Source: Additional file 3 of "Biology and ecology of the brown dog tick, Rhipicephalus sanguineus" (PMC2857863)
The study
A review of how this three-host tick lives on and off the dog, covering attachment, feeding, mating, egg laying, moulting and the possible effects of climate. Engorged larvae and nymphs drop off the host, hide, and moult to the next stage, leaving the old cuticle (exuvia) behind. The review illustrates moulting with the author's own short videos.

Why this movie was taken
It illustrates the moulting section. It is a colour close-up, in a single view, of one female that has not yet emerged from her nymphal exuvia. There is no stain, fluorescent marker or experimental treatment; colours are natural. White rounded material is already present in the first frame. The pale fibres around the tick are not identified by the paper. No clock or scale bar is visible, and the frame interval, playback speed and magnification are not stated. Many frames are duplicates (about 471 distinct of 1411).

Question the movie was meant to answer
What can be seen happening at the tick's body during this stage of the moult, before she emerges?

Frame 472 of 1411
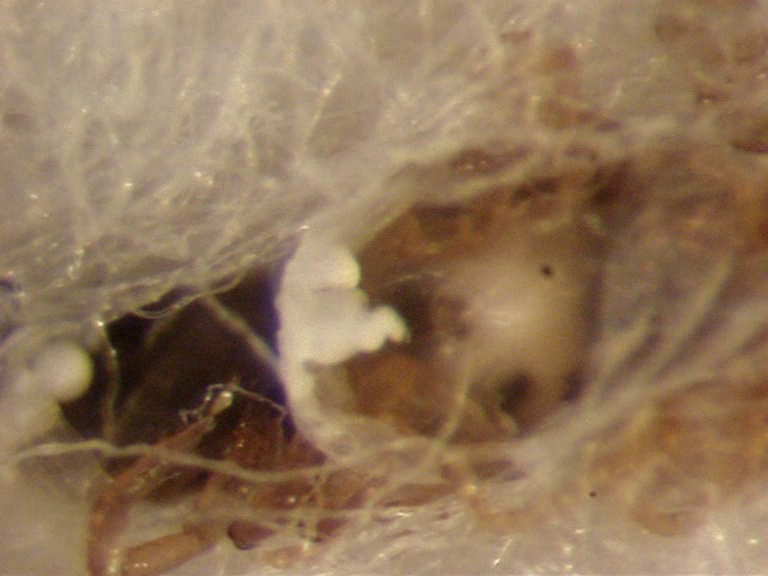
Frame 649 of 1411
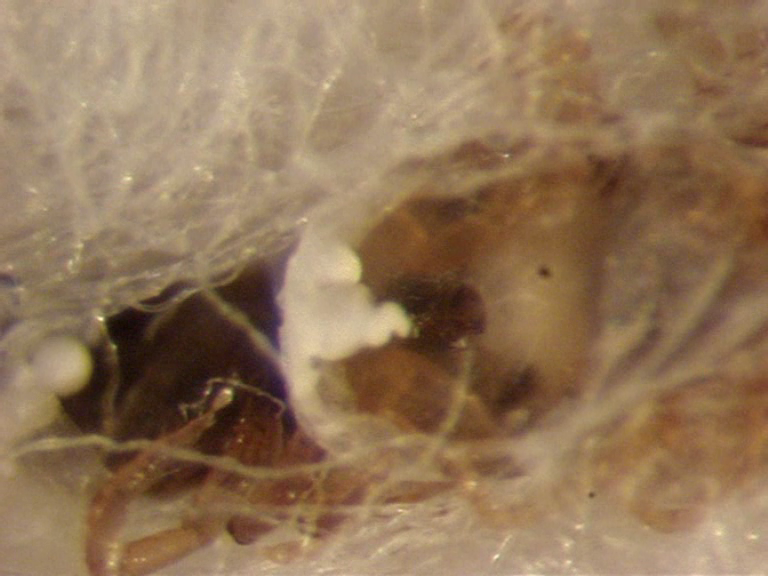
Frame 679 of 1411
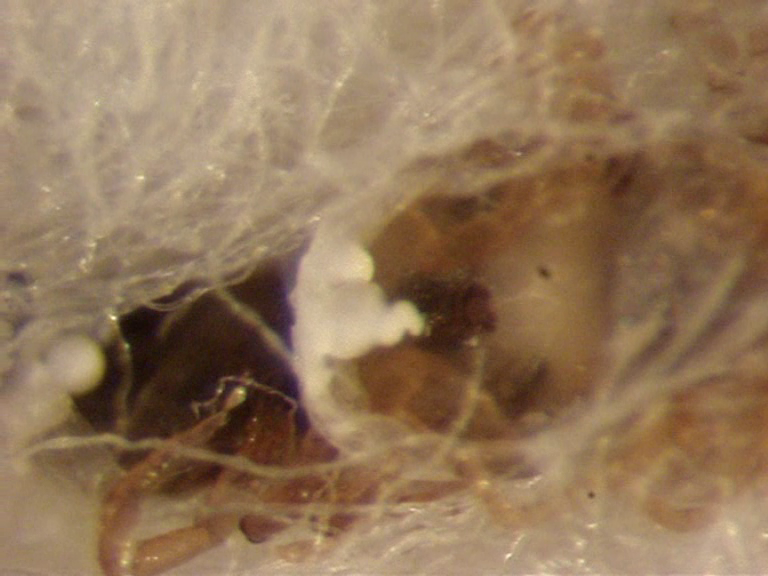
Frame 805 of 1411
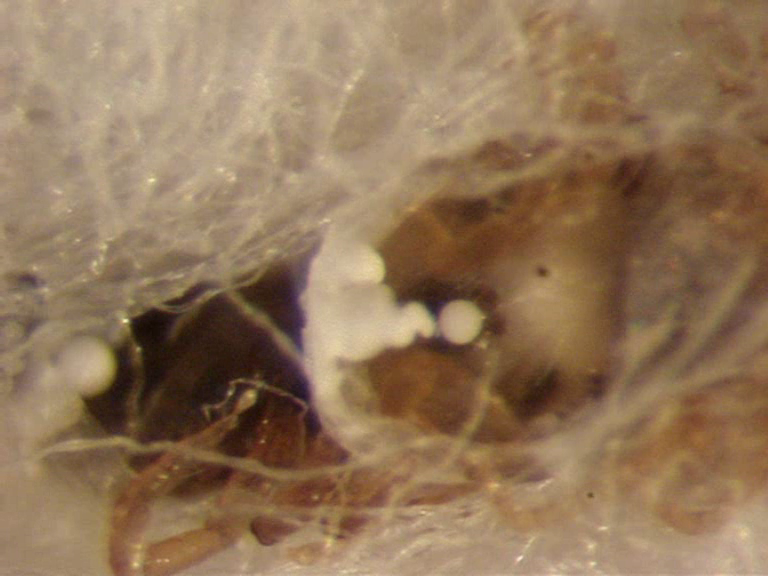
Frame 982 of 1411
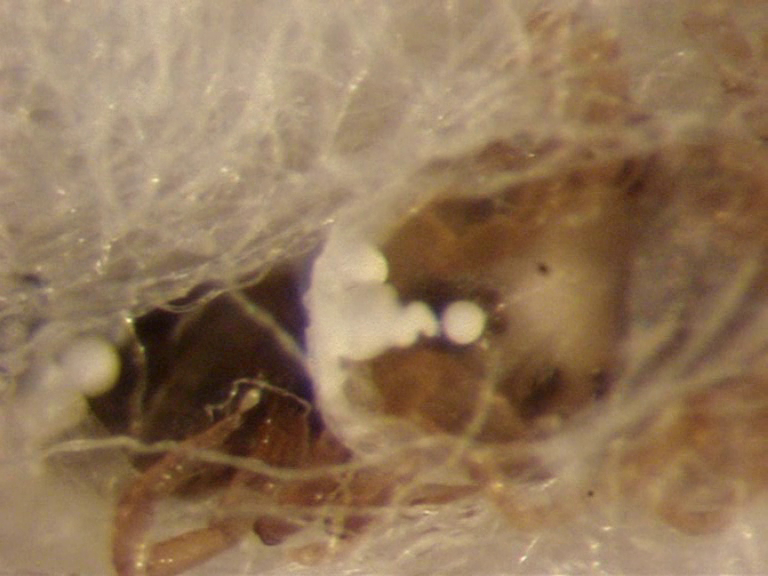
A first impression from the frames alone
The enclosed female voids one discrete white droplet before emerging. Seen: the gap is empty at 679, holds a part-grown pale sphere at 685, and a full-sized sphere is present by 688 (note 6) and at 726. The edge at the dark body stays fixed while the far edge advances. Established: ticks void white, guanine-rich waste through the anus. Inference: the adult's rectal sac and hindgut already expel waste through a working anus while she is still inside the nymphal exuvia. The background mentions white material in the first frame but not an act of voiding. The droplet is complete within about two distinct images, whereas the posture change before it takes about a hundred frames, so expulsion looks like a rapid squeeze.

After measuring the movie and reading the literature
Moulting tick excretes a white droplet before emerging
One female brown dog tick, still inside her old nymphal skin, passes one white waste droplet; this is exactly what the author says the video was made to show.

The limits come first: this is one droplet from one female, the anus is not resolved, nothing was assayed and there is no clock. The act was not verified in either of the other two movies, although white spherules appear in both.

Within those limits the first reader was right about what happens. A tick that has finished feeding moults inside its old skin, and this female, still enclosed, passes a white droplet. Before it the gap between the old white mass and the dark body is empty. At frame 685 a small, sharp-edged pale sphere sits against the dark body, clear of the old mass, and by 688 it is full-sized and touches that mass. Its diameter goes from 34 to 51 pixels, so about 30% of the volume is out at 685. The body-side edge stays put while the far edge advances, and the rest of the scene moves by no more than 0.1 pixel. The two brightness steps at this spot are at least six times larger than any other there. Drift, refocusing, a splice or budding from the older mass do not explain this.

The interpretation is also the author's. Additional file 3 is titled 'Excretion' and described as the exact moment a female excretes a white spherule of faeces before emerging. The text says ticks start to defecate even before the old integument ruptures, and that the white material is guanine, xanthine and similar compounds gathered in the rectal sac and voided through the anal pore. Figure 7a shows similar spherules on moulting ticks. So the opening and chemistry rest on the paper and established tick biology, not on these pixels; 'rapid' is only relative.

The moulting section does not mention one detail. After release the droplet shrinks smoothly and exponentially to about 42 pixels, losing about 43% of its volume, and its wet-looking highlights vanish near frame 785. Edge sharpness is unchanged, so focus is an unlikely cause. Drying is the likely one, but the touching old mass grows by 1.2% over the same interval before falling 4% below its start, so fluid passing into it cannot be excluded. One drying drop without a time scale is not a surprising result.

The closest paper is the source itself. A mite study covers guanine storage but not this act, and seven searches found no other filmed case. The event is real, correctly read, and is the stated subject of the video, so its interest as a discovery is low.

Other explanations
1) Budding from the old white mass: growth starts at the body side with a dark gap, and the mass does not move; about 1%. 2) Condensation or clear fluid: opaque pale from the start, full in two kept images, then shrinks; about 1%. 3) Another opening (gonopore, gland): anatomy unresolved, so only the author's identification and the matching spherules in Fig 7a count against it; about 2%. 4) Existing sphere moved or brought into focus: the partial sphere at 685 is smaller but equally sharp-edged (0.171 against 0.176 at 688) and the scene is still; under 1%. 5) Splice or compression: no scene-wide jump; under 1%. For the shrinkage: focus change is disfavoured by stable edge sharpness; zoom is disfavoured because the mass changes 4% or less in area while the droplet loses about 32%; fluid wicking into the touching mass (mass area +1.2%) or back to the body stays open, about 20%.

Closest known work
Nearest: PMC2857863, the source (opened; moulting section read): same movie, same event, same identification; it differs only in giving no measurements. PMC5486845 (opened, passages): guanine in Malpighian tubules and rectal vesicle of a predatory mite, citing tick work; same waste route, no moulting tick or filmed voiding. PMC10490126 (opened by word search): tick ecdysis neuropeptides, no match for excretion terms. PMC5806362 (not opened): tick faecal proteins. Left as new: only the measured filling and the shrinkage of one droplet.

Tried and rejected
A second voiding in S1 or S2: none verified; S2 hits inspected were moving ticks or shifting spherules, the rest not individually inspected. A first half-maximum diameter measure locked onto the old mass and was discarded for a circle fit with small residuals. Progressive whitening dropped: droplet-to-mass brightness rises from 0.90 to about 0.99 and falls back to about 0.93, so lighting or focus may explain it. My earlier statement that the old mass stays within 2% is corrected to about 4%. Eight-term-set literature searching (seven searches) found no other filmed case; this covers openly licensed titles and abstracts only.

